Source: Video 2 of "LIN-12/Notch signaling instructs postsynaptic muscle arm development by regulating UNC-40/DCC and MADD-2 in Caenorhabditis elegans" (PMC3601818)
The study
The authors ask how motor neurons of the egg-laying circuit come to connect with one type of vulval muscle (vm2) and not its neighbour (vm1). They isolated mutants in a genetic screen and compared their muscles, egg laying and muscle calcium with wild type.

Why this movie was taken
It is part of the functional tests. It shows a behaving adult hermaphrodite, about 24 h after the L4 stage, carrying lin-12(wy750), a missense mutation in a Notch receptor gene, in a blue-light-insensitive background (lite-1). A separate movie shows wild type. The vulval muscles express GCaMP3 (calcium sensor) and mCherry (calcium-insensitive reference). Colour gives the GCaMP3/mCherry ratio, from 0 (dark blue, low calcium) to 1.2 (red, high calcium); brightness follows fluorescence intensity. Single panel after a title card, which says anterior is to the right at the start and the animal begins moving to the left. Confocal slices 18 µm thick, 20 frames per second; the stage was moved by hand to follow the worm. No clock or scale bar is given.

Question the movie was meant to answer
When and where does calcium change in the vulval muscles of this mutant, and how do the muscles move?

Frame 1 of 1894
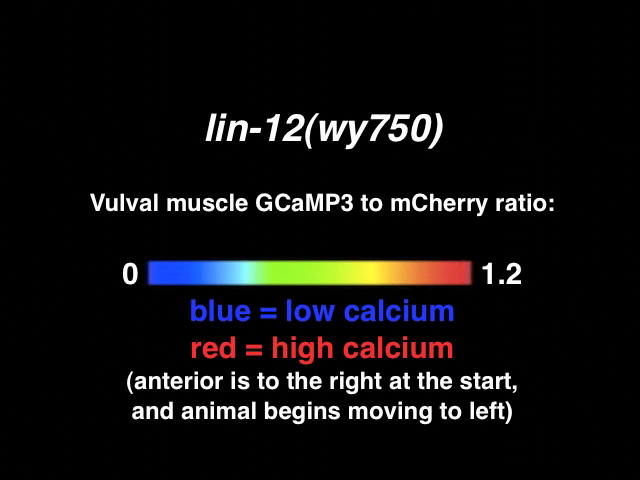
The system is the egg-laying apparatus of an adult hermaphrodite. Eight vulval muscles, four vm1 and four vm2, are arranged around the vulva in anterior and posterior groups and pull its lips open so that eggs can leave the uterus. In wild type, the HSN and VC motor neurons synapse mainly onto vm2, at membrane extensions called muscle arms that meet along the midline of the vulva. Gap junctions are thought to link the muscles. HSN releases serotonin and neuropeptides that raise vulval muscle excitability, while VC neurons release acetylcholine. Calcium entry then drives contraction. Other work describes weak twitches as well as strong, coordinated contractions that expel eggs.

This animal carries a missense mutation in LIN-12, a Notch receptor that also acts in cell-fate decisions during vulval and sex-muscle development. The experiment probes whether its muscles still generate calcium transients, and whether vm1 and vm2 fire together. Dividing GCaMP3 by mCherry helps separate real calcium changes from movement and focus shifts.

No muscle is visible yet, so calcium and contraction cannot be judged. The card places anterior to the right with movement to the left, so the worm should begin by backing up, and locomotion may itself accompany muscle activity.

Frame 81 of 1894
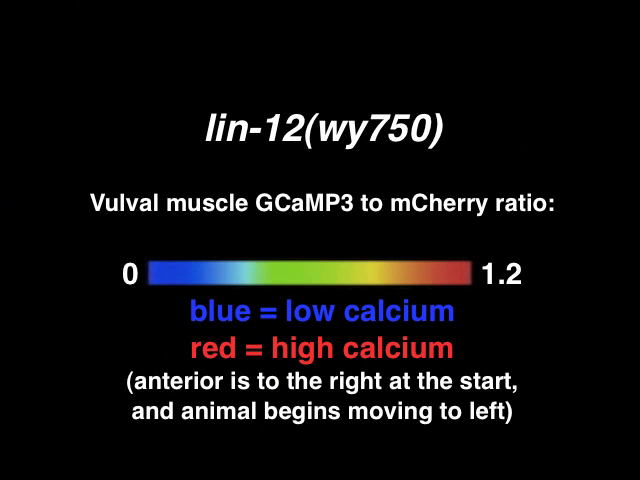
The vulval muscles are still out of view, because the title card remains up, so this interval says nothing about their calcium or contraction. The slight dimming of the colour scale comes from the video and does not report any change in the animal.

When the muscles appear, the useful test will be whether a calcium rise stays within one muscle or one side of the vulva, or reaches the anterior and posterior groups together. If the LIN-12 mutation disturbs the vm2 arms, where synaptic input arrives and the two groups meet, the muscles might still fire but do so weakly or out of step. That is a prediction, and muscles can also be excited by routes other than those synapses. The ratio will be the guide to calcium, since a muscle can dim simply by leaving the focal slice.

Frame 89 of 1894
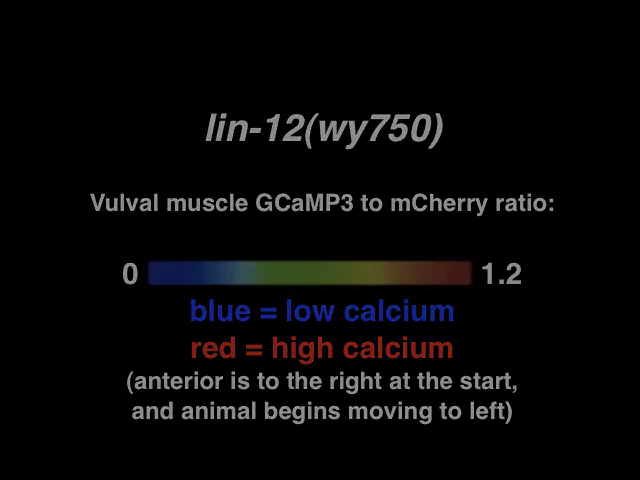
The vulval muscles have not yet appeared: the title card is only fading out, so calcium and contraction in this mutant remain unobserved, and the fading scale carries no information about the ratio.

The first muscle frames will matter most as a baseline. At rest, vulval muscle calcium should be low, so a low ratio in all the muscles would give the reference against which a transient can be judged. A ratio that starts high in some of them would mean that recording began during activity, perhaps a twitch. Because the worm is expected to be backing up at the start, body bending could also shift or compress the muscles passively, so I would call a contraction active only if a muscle shortens as its ratio rises.

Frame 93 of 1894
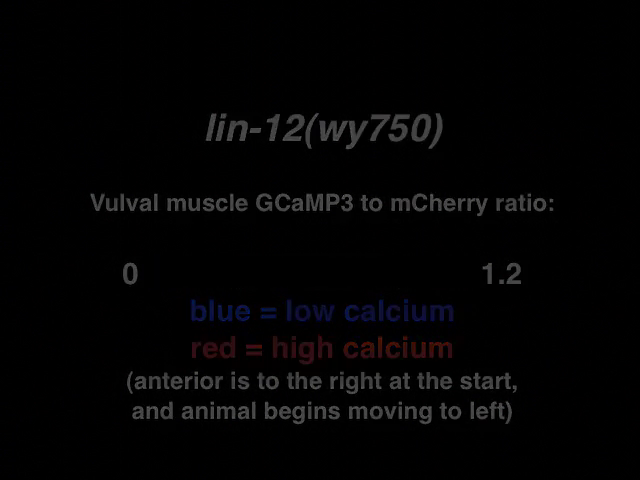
The vulval muscles are still not in view, because the title card is in its last stage of fading, so neither their resting calcium nor any contraction in this mutant can be judged yet. The loss of the ratio scale belongs to the fade and says nothing about the animal.

Timing will matter once the muscles appear. At 20 frames per second, each frame spans 50 ms, while GCaMP3 generally takes on the order of a hundred milliseconds or more to respond and longer to decay. The ratio will therefore trail the true calcium rise slightly and outlast it, so a muscle could begin shortening at about the time its ratio starts to climb, or even just before. Small differences in onset between the anterior and posterior groups would be hard to interpret, whereas a transient that stays in one group throughout would be convincing evidence of local activity.

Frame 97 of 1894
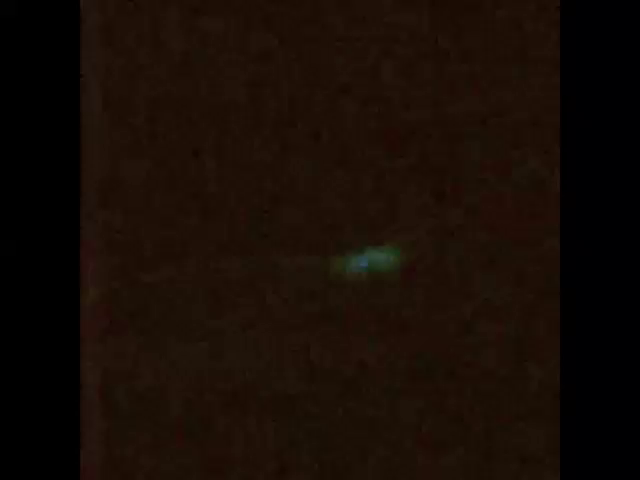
The vulval muscles have come into view, and they appear to be at low to intermediate calcium, with no strong transient under way. The GCaMP3/mCherry ratio sits in the lower-middle part of its range across most of the muscle group. A small patch toward its posterior side is lower still, and nothing approaches the high end. This probably reflects muscles at or near rest, but the ratio is not an absolute calcium measure, so the tail of an earlier twitch remains possible.

The muscles form one compact cluster in which vm1 and vm2 cannot be told apart, nor can the anterior and posterior groups be cleanly separated. The lower patch could be a less active muscle or simply uneven sensor signal, so I would not read it as local activity. The image is still fading in, which makes brightness uninformative. Contraction and backing up cannot be judged until the muscles can be followed over time.

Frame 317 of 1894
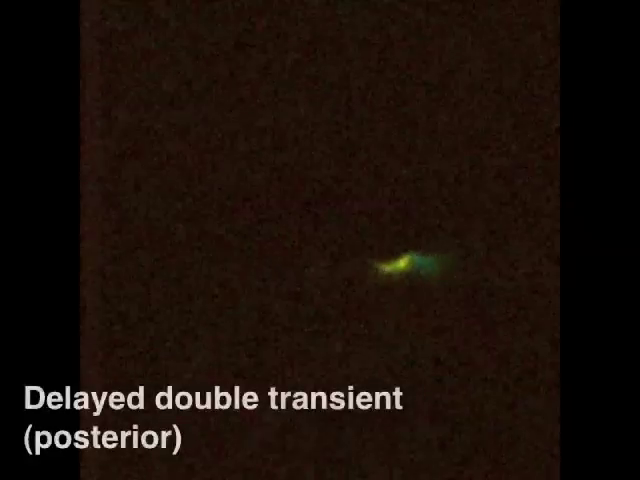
The anterior and posterior vulval muscles now fire separately, so calcium entry in this mutant is intact but poorly coordinated. All the muscles first held a steady low ratio for about 6 s, which makes rest more likely than the tail of a twitch. Calcium then rose in the anterior group within about half a second, to roughly 0.8, highest at its end nearest the vulval midline, while the posterior group stayed low. The authors label this a single anterior transient. It was largely over when, 3.8 s after its onset, the posterior group began its own moderate transient, which peaked near 0.6 and is now falling. A gap of seconds is too long for GCaMP3 lag to explain.

The anterior half does not clearly shorten at its peak: the cluster keeps its length or stretches slightly as the body moves, so contraction cannot be judged here. Weak excitatory input through the vm2 arms, or poor coupling across the midline, could explain the separation, but wild-type muscles may also twitch locally. The authors label the current event a delayed double transient; the anterior half of that double is not yet visible. vm1 and vm2 remain unresolved.

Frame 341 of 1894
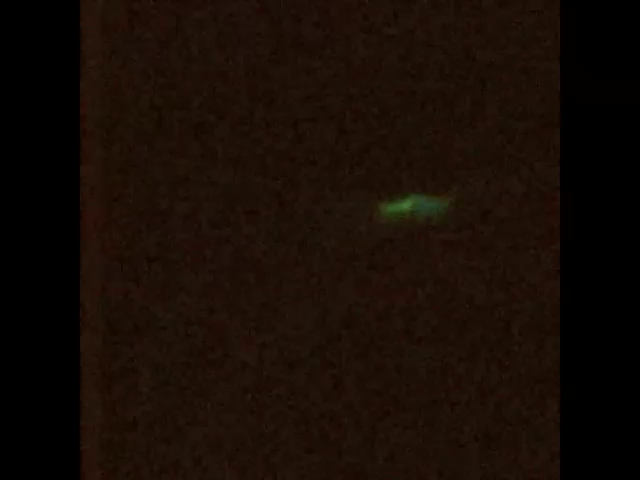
The posterior vulval muscles are recovering from their transient, and calcium has not spread to the anterior group. Over about 1.2 s, the posterior ratio falls gradually from moderate to low-intermediate, still slightly above the anterior muscles, which stay near baseline throughout. Calcium entry has probably stopped or slowed, letting pumps and exchangers return calcium to the stores and outside the cell. Slow release of calcium by GCaMP3 would stretch the visible decline, so the muscle may relax sooner than the ratio suggests.

No anterior response follows yet. The authors marked the earlier anterior transient as single, so this posterior event is probably the first half of their "delayed double" and its anterior partner is still to come. The anterior muscles had nearly recovered before the posterior ones fired and have been quiet for seconds since, so any partner would have to be excited well after the posterior group. Uneven shared input or two independent twitches could both produce this. Neither group clearly changes length, so this weak event gives no firm evidence of contraction or vulval opening.

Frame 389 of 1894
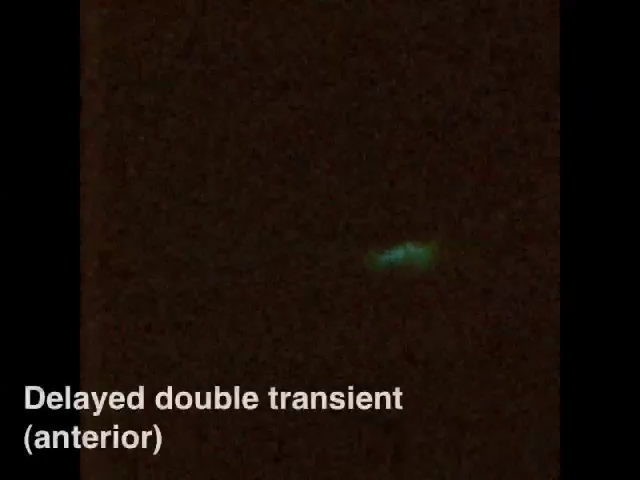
The posterior vulval muscles have completed their recovery, and both groups now sit near resting calcium. The posterior ratio falls to near baseline within about the first second and stays there. The anterior muscles remain at their own low baseline, at most a touch higher than the posterior ones, a difference no larger than the one seen at rest, so no new calcium entry is evident yet.

The authors now label the anterior part of the delayed double, which fixes the intended order as posterior first, anterior seconds later. More than 4 s have already passed since the posterior transient began, and no anterior rise has followed.

With posterior calcium already back near rest, a directly spreading calcium wave is unlikely. Each group more probably reaches threshold on its own, perhaps from shared but uneven input or spontaneous excitability. Poor coupling across the midline remains a guess. Neither group clearly shortens, so no coordinated pull on the vulva is evident.

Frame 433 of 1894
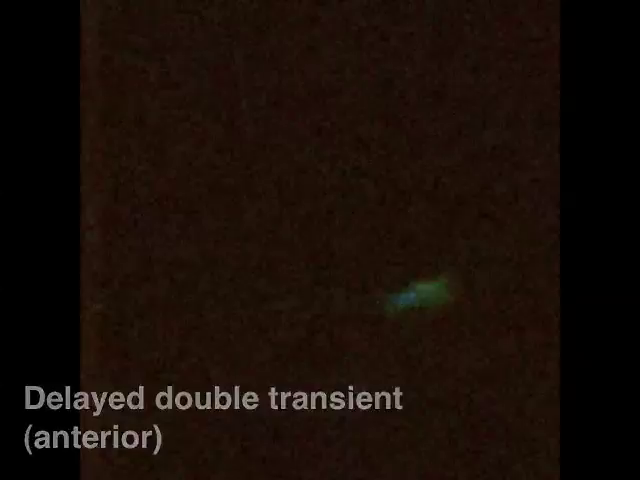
The anterior vulval muscles fire the second half of the delayed double, confirming the posterior-first order. Their ratio jumps from low to moderate within about 0.4 s, most strongly beside the vulval midline, then falls over nearly 2 s to low-intermediate. It is the weakest event so far. This fast rise and slow decay suit a brief calcium entry, probably through voltage-gated channels, followed by pumping out and slow GCaMP3 unbinding.

The posterior group stays low throughout, with a sharp boundary near the vulval midline. Roughly 4.5 s separate the onsets of the two halves, so the anterior event looks like a fresh excitation. If gap junctions link the groups here, they did not carry enough current to bring the posterior muscles to threshold; a refractory period after their own transient is another possibility.

The cluster's length barely changes while anterior calcium is high and does not recover as it falls, so this weak transient gives no measurable sign of contraction, and no vulval opening can be seen.

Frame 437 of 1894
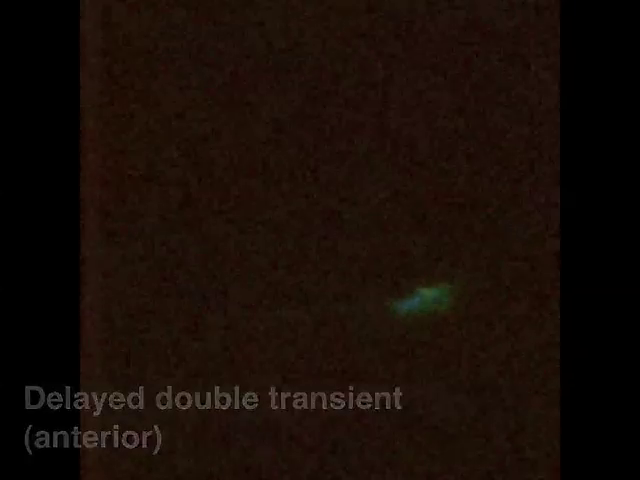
The anterior vulval muscles are still recovering from their half of the delayed double, and no new calcium entry is evident in either group. Over about 0.2 s the anterior ratio slips slightly further within the low-intermediate range, a change barely beyond frame-to-frame variation but in line with the decline already under way. The posterior group stays low, so the difference across the vulval midline is shrinking because anterior calcium is falling, not because posterior calcium is rising.

The posterior muscles had been near rest for seconds before the anterior event, yet they have not followed it. That weakens refractoriness as the explanation, though it does not rule it out, and leaves insufficient excitation or weak coupling as the likelier guesses. The cluster does not clearly change length in this short interval, so there is no sign of a further twitch.

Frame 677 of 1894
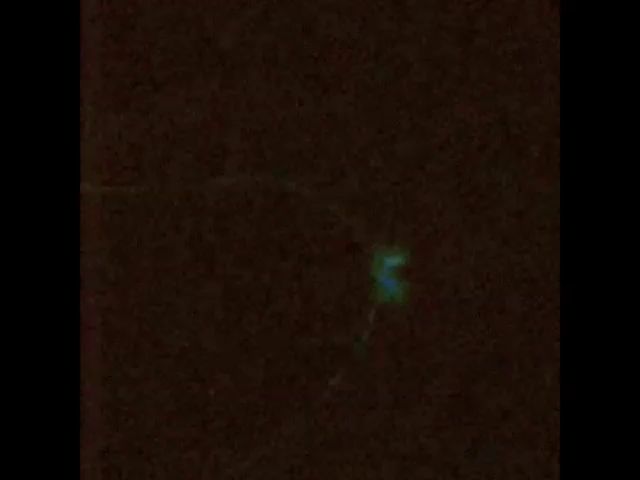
The vulval muscles stay quiet for about 12 s while the worm throws its body into a deep ventral turn around them. The anterior group finishes its calcium decline within the first 2 s, and both groups then hold a low ratio, with the anterior side at most slightly higher. No second posterior response follows, so the delayed double has ended.

A faint line, probably the ventral nerve cord or ventral body edge, runs from both ends of the cluster. On the anterior side it curls round until the front of the worm points back the way it came, and the bend then reaches the vulva, with the line on its concave, ventral side. As the bend arrives the cluster shortens along the body axis, folds into a bracket and swings through roughly 70 degrees. In other work worms back up and then make such a tight ventral turn to change direction (PMC3614513), which would suit this animal if it began by reversing. With no calcium rise, the folding is most likely passive, driven by body-wall muscles. Even this deep bend triggered no visible transient.

A high-ratio structure appears briefly at the far anterior end of the line; it probably lies in the head region and should not be counted as vulval activity.

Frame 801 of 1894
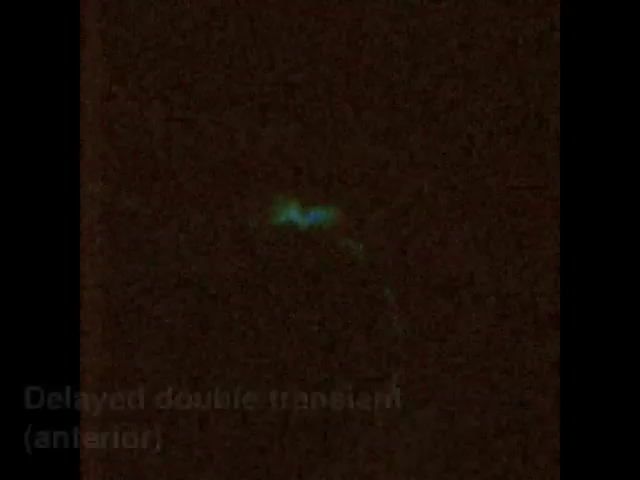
The vulval muscles stay near resting calcium for about another 6 s while the worm completes its turn, then reach a point where the authors begin to label the anterior half of another delayed double. No transient is convincing yet: the anterior side keeps a very slightly higher ratio than the posterior, but it did so throughout the interval, so this may be a difference in baseline rather than new calcium entry.

The folded cluster swings round by a further quarter turn and straightens into a longer, shallow shape, while the line along the body is now curved mainly on the posterior side of the vulva. The deep ventral bend has therefore passed the vulva toward the tail, as in forward movement, and the animal's front end now points roughly opposite to its starting direction. Lengthening without a drop in ratio supports the view that the earlier folding was passive, and neither bending nor unbending visibly excited the muscles.

If the anterior group now fires first, the posterior-first order would not be fixed, which would argue against one group always driving the other.

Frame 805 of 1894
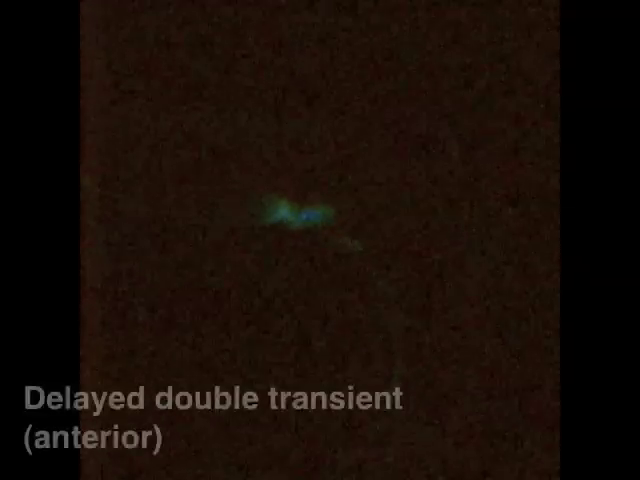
The vulval muscles have not clearly changed in calcium over this 0.2 s, so the anterior event the authors are announcing is not yet convincing. One half of the cluster keeps a low-intermediate ratio and the other a lower one, much as before, and neither climbs by more than the flicker between frames. When the anterior group fired earlier, its ratio rose to moderately high within about 0.35 s, so a similar event would probably show itself very soon if calcium channels were opening now.

The cluster shifts slightly and its higher-ratio end looks more spread out, with no sign of shortening. That fits continued passive stretching or a small change of focus as the body moves. The adjoining line along the body also fades, most likely because it is leaving the optical slice. Neither change is evidence of contraction.

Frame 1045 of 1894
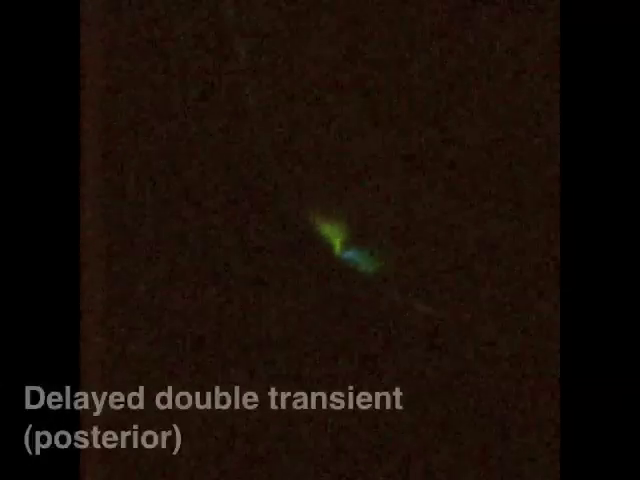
The anterior and posterior vulval muscles now fire alternately, so each group can be excited strongly without recruiting the other. Anterior calcium begins to rise about 0.8 s into this interval and reaches roughly 0.8 in under a second, then decays over about 1.5 s as the posterior group stays low. Nearly 4 s after the anterior onset, the posterior muscles have their own moderate transient, near 0.6 and brightest next to the vulval midline, with the anterior side near rest. Both return close to baseline before the anterior group fires again, about 5 s after the posterior onset and as strongly as before. Its ratio is still slightly raised now, and the authors' label suggests a posterior partner is about to follow.

Anterior leads here, whereas posterior led in the earlier double, which argues against one group always driving the other. Alternation could reflect uneven neural input, perhaps from the locomotor motor neurons VA7 and VB6 that innervate vm1 (PMC5142809), or independent twitching with weak coupling across the midline. The whole cluster lengthens during both anterior transients as the body unbends, so local contraction is not clear, and neither a joint pull nor an opening is evident.

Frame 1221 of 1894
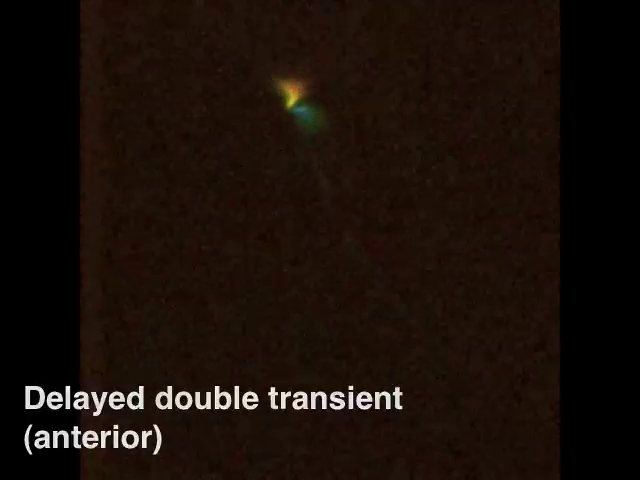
The vulval muscles now produce their strongest transients so far, with the posterior group answering the last anterior event and the anterior group then firing again. Posterior calcium starts up just over 2 s after that anterior onset, climbs to the top of the scale within about 2 s and stays there for about another 2 s, while the anterior ratio settles near rest. Only 3.5 s after the posterior onset does the anterior group rise. For about 1.6 s both groups are well raised, crossing at roughly 0.87 as posterior calcium declines. Anterior calcium then stays near the top for about 3 s and is now falling. These plateaus suggest sustained or repeated calcium entry, although the scale may hide the true peaks.

The anterior half shortens from an elongated band to a compact wedge as its ratio rises, making active contraction more convincing than before. A dark cleft at the vulval midline deepens while posterior calcium is high and is deepest just as both groups are active, then closes. The lips may part a little when both sides pull, though bending could contribute. No egg is released.

Even strong posterior activity does not recruit its partner promptly. Direct electrical spread should be much faster, so staggered input or independent excitation remains likelier, perhaps because mutant vm2 arms are defective.

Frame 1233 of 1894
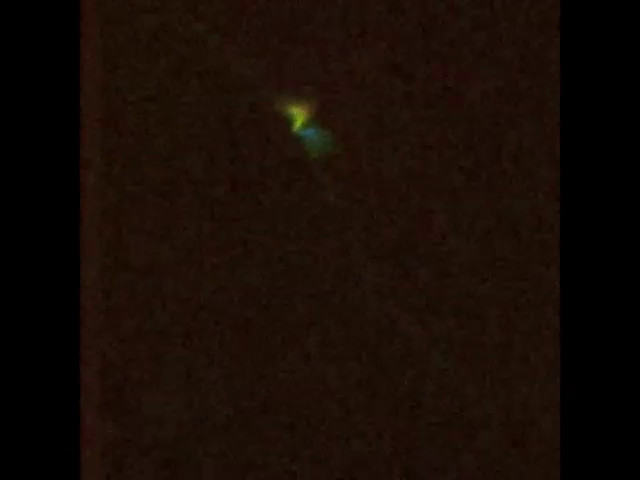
The anterior vulval muscles have begun recovering from their strong transient, while the posterior group stays near rest. Over 0.6 s the anterior ratio drops from high to moderately high, most visibly at the end away from the vulval midline, and it remains well above the posterior side. Calcium removal now probably exceeds entry, with slow GCaMP3 unbinding stretching the visible decline.

The anterior half stays a compact wedge and has not lengthened as its ratio falls. Either calcium is still high enough to hold some tension, or body posture is keeping it short, so its shape alone is not firm evidence of active contraction.

The posterior muscles do not fire again despite the seconds of high anterior calcium beside them. They had recently fired strongly themselves, so refractoriness could contribute here, but weak coupling across the midline also fits. The boundary between the groups stays sharp, with no sign of calcium spreading across it.

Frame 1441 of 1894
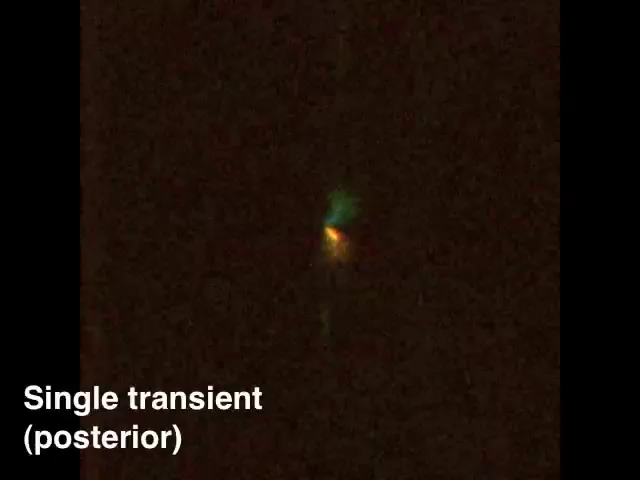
The posterior vulval muscles fire strongly on their own after both groups have recovered. The anterior group clears most of its calcium within about 1.75 s, and both then stay near rest for roughly 7 s. Posterior calcium next climbs to high in under 1.75 s, brightest beside the vulval midline, while the anterior ratio stays low. That hotspot could mark where calcium enters, but overlapping muscles may also brighten it.

The anterior muscles had been quiet for seconds, so refractoriness is an unlikely reason for their silence. Insufficient drive or weak coupling across the midline fits better. The authors call this a single transient, implying that no anterior partner follows, though these frames cannot yet show that.

The anterior half lengthens modestly as its calcium falls, consistent with relaxation. The cluster folds before posterior calcium rises, so the posterior half's compactness is uncertain evidence of contraction. The bend might coincide with locomotor input, but earlier bends produced no transient. No vulval opening is evident.

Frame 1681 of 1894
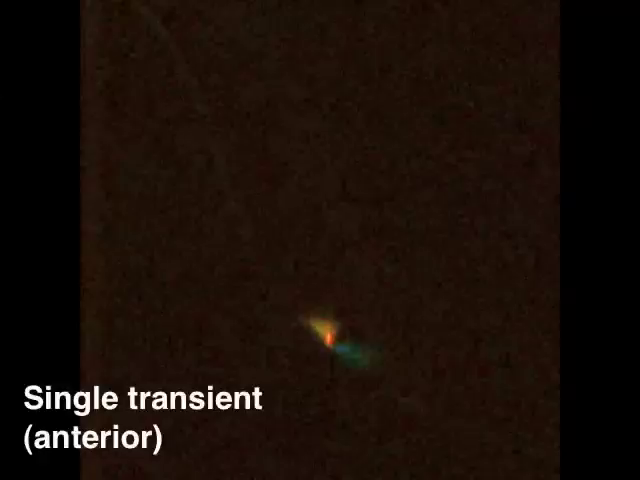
The anterior vulval muscles now fire strongly without the posterior group, after a long quiet period that confirms the earlier posterior event as single. Posterior calcium falls most of the way within 1 s and nears rest by about 2 s. No anterior partner follows, and both groups stay low for roughly another 9 s. The anterior ratio then jumps to high in about half a second, reaching the top of the scale beside the vulval midline, while the posterior group stays low. The authors label this a single anterior transient.

Both groups have now been brightest at their midline ends. Input at vm2 arms could explain this, but in other work the largest calcium changes in twitches lie at the ventral tips of vm1, which lacks HSN and VC input (PMC5142809). Fibres converging on the vulva could also look this way, and vm1 cannot be separated from vm2 here.

The cluster unfolds during the quiet period without a calcium rise, so this is probably passive. The anterior half sharpens into a wedge as it fires, suggesting contraction, yet the cluster's overall length does not fall. Such a one-sided pull would probably open the vulva poorly; no egg release is visible.

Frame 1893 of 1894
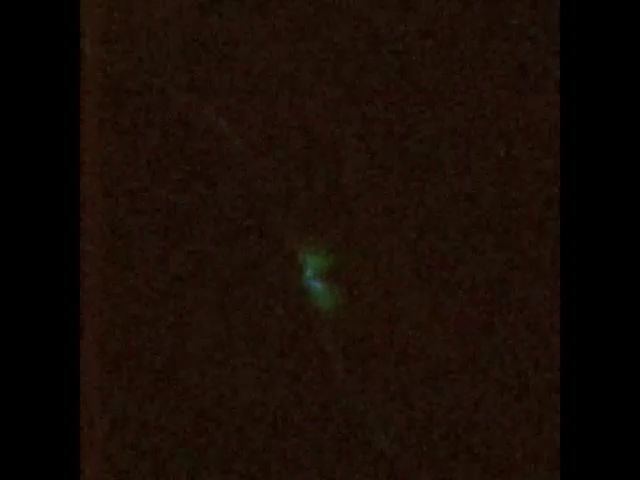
The anterior vulval muscles fire a second, stronger transient, and the posterior group follows only as that calcium clears, giving a last delayed double. Anterior calcium first falls to low-intermediate, then rebounds throughout the wedge to the top of the scale within about 1.6 s and stays there for about a second. Some 3.7 s after this second onset, with the anterior ratio back to moderate, the posterior group rises within half a second to about 0.75, brightest beside the midline. It decays over about 2 s, and both groups are near rest by the end.

Because the anterior group refires about 2.5 s after its previous onset and before fully recovering, a refractory period lasting many seconds is a poor explanation for the earlier failures to follow. Separate or uneven drive, with weak coupling across the midline, fits better. Defective vm2 arms remain a guess, since vm1 and vm2 were never resolved.

The anterior wedge is most compact at peak calcium and lengthens as it falls, supporting a local twitch, though the later fold probably reflects bending. The midline cleft deepens briefly as the posterior group fires while anterior calcium is still falling. The two groups overlap but do not peak together, and no egg emerges.

